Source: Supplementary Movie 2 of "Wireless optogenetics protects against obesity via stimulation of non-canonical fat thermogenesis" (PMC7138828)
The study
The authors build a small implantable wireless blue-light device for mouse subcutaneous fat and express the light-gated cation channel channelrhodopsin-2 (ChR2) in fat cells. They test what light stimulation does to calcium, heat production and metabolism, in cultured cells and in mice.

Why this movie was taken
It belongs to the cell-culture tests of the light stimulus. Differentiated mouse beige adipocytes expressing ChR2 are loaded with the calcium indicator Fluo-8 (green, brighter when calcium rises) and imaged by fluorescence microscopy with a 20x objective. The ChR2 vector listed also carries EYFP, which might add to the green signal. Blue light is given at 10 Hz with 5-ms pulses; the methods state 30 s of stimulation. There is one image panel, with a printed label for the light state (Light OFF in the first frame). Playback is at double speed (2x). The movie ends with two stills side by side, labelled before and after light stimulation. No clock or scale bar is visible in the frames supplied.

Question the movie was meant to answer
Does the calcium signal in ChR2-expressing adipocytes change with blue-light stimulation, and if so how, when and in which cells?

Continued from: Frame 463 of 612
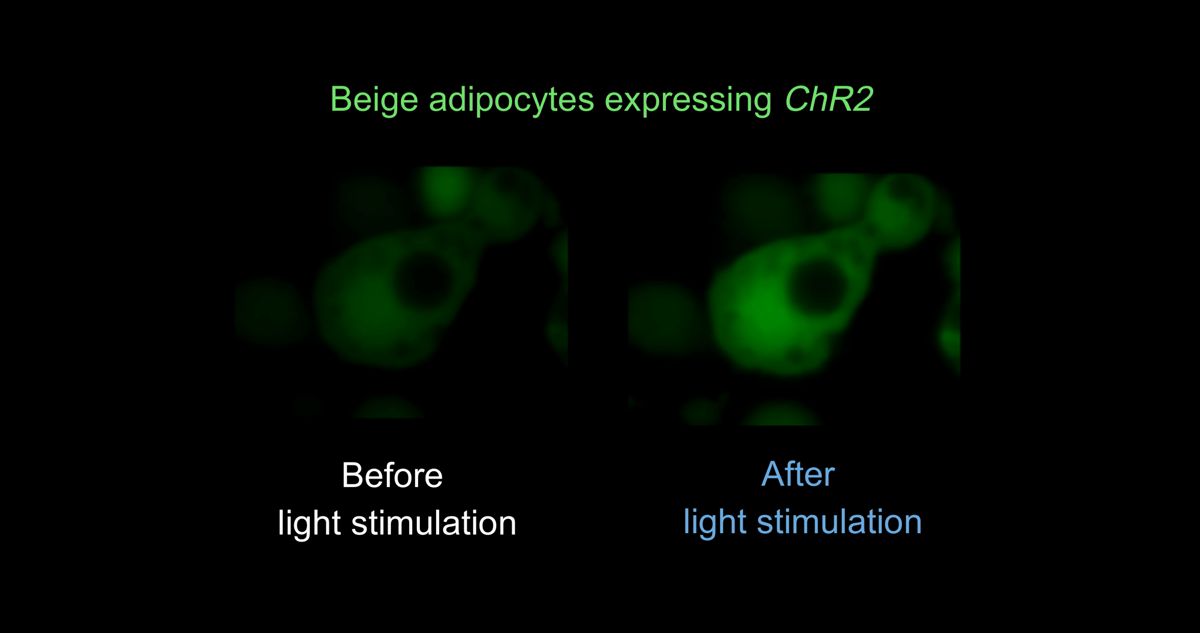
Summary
Beige adipocytes keep cytosolic calcium low because SERCA and plasma-membrane pumps balance entry and leak. Light-opened ChR2 depolarises the cell and admits cations, including a little calcium. In this movie two signals overlap. The first is a slow drift that begins before stimulation: with the light off (to about frame 125), Fluo-8 climbs about one fifth in the central cell and in the neighbour at its narrow end, while the brightest neighbour dims by about one seventh. The second is a set of flashes shared by every cell after the light comes on (between frames 125 and 127), for example near frames 127, 143, 161, 199, 239, 331, 353, 369, 409, 425 and 445. They start and end within a few frames and leave no tail, so they are most likely stimulus light adding excitation.

After onset the central cell keeps climbing at its earlier pace, slows after about frame 240 and levels near frame 360, at about one and a half times its start. The touching neighbour levels near frame 240, then declines. The large droplet keeps its size. The after still matches a flash near frame 353, with the light still on. No clock is visible, so seconds cannot be given.

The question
Not convincingly answered. The signal certainly changes during stimulation, but the only changes timed to the light are the brief shared flashes, which do not behave like calcium. The slow rise in the central cell and its touching neighbour started in the dark period and shows no step or steeper slope at light onset. A small ChR2 response could be hidden in it. It could also be calcium admitted because the imaging light opens ChR2, or a focus change; bleaching may add to the neighbour's dimming.

The before and after stills show about a twofold gain in the two cells, but this combines the earlier drift with a flash. Removing the flash leaves about two thirds and one half. The movie has no cells lacking ChR2, no unstimulated cells followed for the same time and no recovery after light, so it cannot assign cause. EYFP and the calcium source are also unseparated.

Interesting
The slow climb precedes the stimulus. Excitation light is known to drive calcium flux in cells carrying a different opsin, melanopsin (PMC5476805), so the baseline here may already be stimulated; focus drift is the main rival. Confidence that the climb precedes the pulses is high, and in its cause low. Imaging ChR2-negative cells, and using a red calcium indicator with a volume marker, would separate these.

The flashes scale all cells together and return to base even between flashes four movie frames apart. Confidence that they are added excitation is high. Recording exposure and pulse times, or placing a non-responsive dye bead in the field, would test it.

Neighbours diverge: the central cell ends brighter, the touching cell rises then falls, and the bright cell only dims. ChR2 expression or clearance may differ, although focus could do the same. Beige adipocytes are reported to communicate through connexin 43 gap junctions (PMC8619175), but no front or delay suggests coupling here. Confidence in any coupling is low. Illuminating one cell, with and without a gap-junction blocker, would test it.

